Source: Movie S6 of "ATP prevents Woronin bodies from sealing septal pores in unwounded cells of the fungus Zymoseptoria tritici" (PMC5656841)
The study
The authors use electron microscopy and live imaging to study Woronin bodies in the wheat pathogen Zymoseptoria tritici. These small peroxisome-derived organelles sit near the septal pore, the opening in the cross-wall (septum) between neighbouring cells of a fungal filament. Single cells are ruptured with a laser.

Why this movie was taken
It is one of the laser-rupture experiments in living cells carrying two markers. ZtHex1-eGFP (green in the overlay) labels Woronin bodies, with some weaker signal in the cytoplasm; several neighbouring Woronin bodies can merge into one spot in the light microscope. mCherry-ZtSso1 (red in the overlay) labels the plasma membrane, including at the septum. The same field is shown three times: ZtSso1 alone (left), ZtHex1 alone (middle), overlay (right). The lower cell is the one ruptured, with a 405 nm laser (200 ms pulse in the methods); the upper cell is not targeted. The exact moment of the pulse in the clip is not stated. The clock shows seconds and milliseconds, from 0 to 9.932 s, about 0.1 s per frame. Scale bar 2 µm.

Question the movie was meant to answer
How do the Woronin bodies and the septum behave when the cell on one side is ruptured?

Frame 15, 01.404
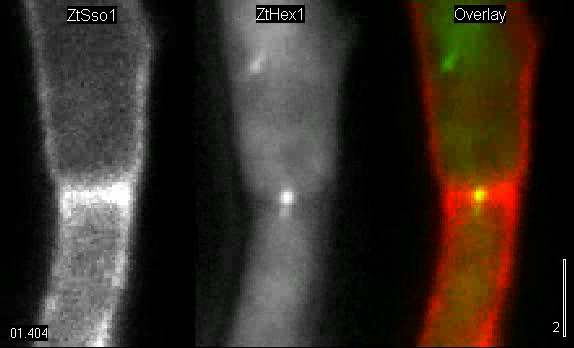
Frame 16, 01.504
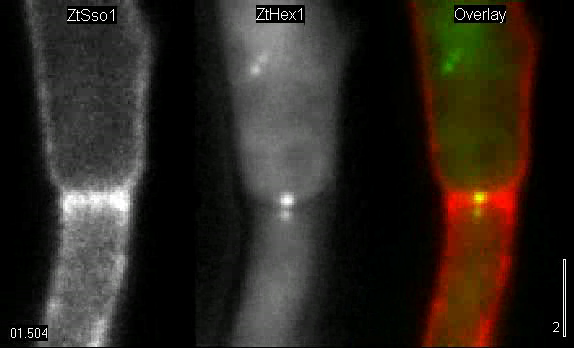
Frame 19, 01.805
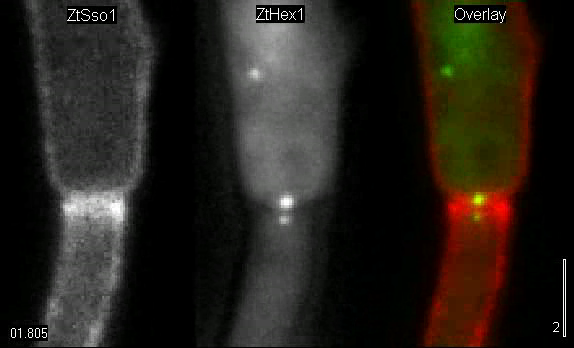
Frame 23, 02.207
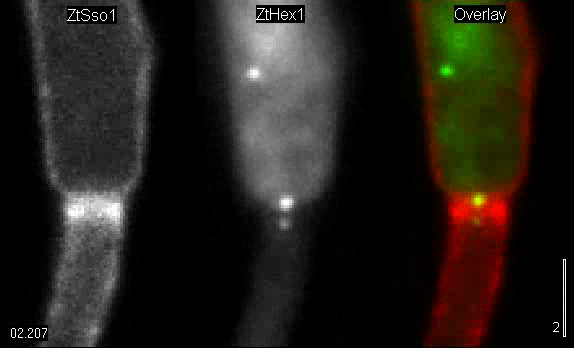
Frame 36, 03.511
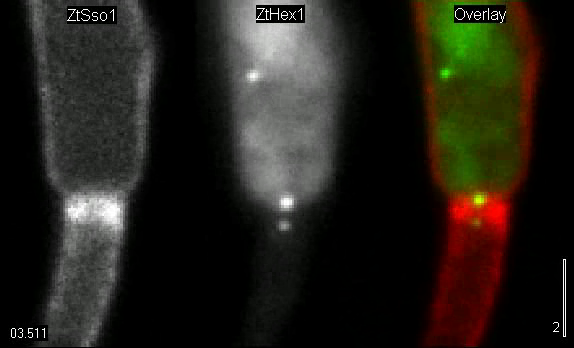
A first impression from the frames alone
The bright Woronin body lies at the intact-side edge of the thickened septal membrane band, not at its ruptured-side edge. Seen: after the collapse, most of the thick ZtSso1 band lies beyond the bright ZtHex1 spot, on the ruptured side, and the fainter spot sits near the band's far edge. The band often shows two bright flanks, with the right flank running down the lower cell's side. Inference: a septum bowed toward the ruptured cell with a plug on its intact face should place the plug near the ruptured-side tip of the band, so simple bowing does not easily explain this layout. The ruptured cell's own plasma membrane may have folded or piled up against the septum, or peeled off its face, with the fainter body at the free edge. An arched or tilted septum, or imperfect registration of the two channels, could also give it.

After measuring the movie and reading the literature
Membrane band widens beyond a stationary pore plug
In this one burst fungal cell, the plug stayed at the living cell's side of the cross-wall while the membrane band spread about a quarter of a micrometre toward the dead cell; whose membrane spread, and why, was not tested.

What is untested comes first. There is no wall dye, 3D stack or label for only one cell's membrane, so I cannot say which cell owns the extra membrane or whether it peeled. Several measurements also limit the claim.

Woronin bodies lie on both faces of the septum. Before rupture the two Hex1 spots flank the Sso1 septum evenly, 5.9 px to each side after the authors' own overlay shift. Just before collapse, the bright spot moves onto the septal peak. After collapse it stays still (SD 0.5 px), but the band grows on the dead-cell side: thickness goes from 0.36 to 0.73 µm and the plug ends 0.29 µm to the intact side of the band's centre. The faint body stays at the far edge. So the reader's observation is confirmed in this cell, and it builds up over time.

The reader's doubt about simple bowing is reasonable. A rough simulation of a bowed septum puts the plug on the dead-cell side of the band, opposite to what is seen. Instead, the centre profile resolves into two Sso1 components about 0.4 µm apart. Such a centre split appears in 2 of 6 cells: this one and S3 cell 2, where it forms an X. S3 cell 3 splits only at the flanks, S3 cell 1 does not, and neither S9 cell splits at its centre. Even here, the right flank prefers a single broad band. The plug-at-the-edge layout is clear in 1 of 2 S9 cells, with little change from before rupture.

I first read the faint body as carried by the far layer. That weakened on checking. Its position follows the near edge almost as well (r 0.76 against 0.87 early), and in both S9 cells the trailing body came closer to the plug instead.

The best reading, about even odds, is slack membrane of the narrowed dead cell displaced from the septum or gathered at its corners. Wall splitting, or a ring of rim folds blurred into the centre, would look similar. Band Sso1 did not increase, so there is no sign of added membrane, though frame scaling makes this weak.

The source paper, the nearest I opened, reports the intact-side plug, bending and linked trailing bodies. Fig. 1e shows a separate bright bar beyond the intact cap but calls it bending; Fig. 2f, for this experiment, shows Hex1 only. The Fig. S1 image could not be opened. What remains new is small: the measured one-sided widening and the occasional split. A wall dye with 3D imaging would decide.

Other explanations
Septal wall splits, swells or is distorted (about 20%). For: gives the same separation; no wall dye. Against: 0.4 µm far exceeds septa in Fig. 1b,d (visual).
Folded rim: a ring of membrane and wall folds where the narrowed cell meets the septum, blurred into the centre, without peeling of the central face (about 15%). For: flanks are brighter and split better than the centre in S3 cells 2 and 3; right flank of S6 is broad. Against: centre itself splits in 2 of 6 cells.
Simple bowed septum with widefield blur (about 7%). For: the paper reports bending. Against: a crude simulation puts the intact-face apex 0.05-0.15 µm to the DEAD side of the band middle for 0.4-0.6 µm bowing; observed -0.29 µm. A flat disc gives -0.07 µm. Blur is assumed.
Septum tilted in z (about 4%). Against: should extend on both sides of a central plug, and does not give the X.
Channel offset (about 2%). Against: constant offset, symmetry before rupture, change over time, and a split within Sso1 alone.
Balloon through the pore (about 2%). Known in this strain (S10, Fig. 2i), but no ring here and the flanks are lateral.

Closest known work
Nearest: PMC5656841 (source, opened). Same: plug on intact side, bending, trailing bodies held near the septum or moving slightly away, balloon of membrane. Left as new: a measured widening on the dead side of a stationary plug (1 cell) and the split Sso1 band at the centre (2 of 6 cells), which it does not describe.
PMC5745230 (opened, passages): same authors' review; Video 3 legend describes the same kind of experiment, plug on intact side, ruptured-side bodies remain associated. No split membrane in those passages.
PMC10023807 (opened, passages): A. oryzae septal pore proteins; says plugging may need membrane resealing. No dead-side membrane geometry found.
PMC5345055, PMC2690989 (abstract openings only): Lah/Leashin tethers of WBs.
PMC4844282 (abstract opening only): plasmolysis in plants, membrane leaving the wall on turgor loss; different trigger and organism.

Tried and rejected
Channel offset as sole cause: symmetry before rupture, change over time.
Simple bowl: wrong sign in simulation.
Membrane added from elsewhere: band Sso1 did not rise; weak because of scaling.
Tether claim from correlation: not specific, the near edge gives 0.72-0.76 against 0.84-0.87; late r 0.14.
General claim that the trailing body moves off: fails in S9, 0 of 2.
General claim of a centre split: 2 of 6 cells; right flank of S6 against.
S10 as a replicate: other class of event.

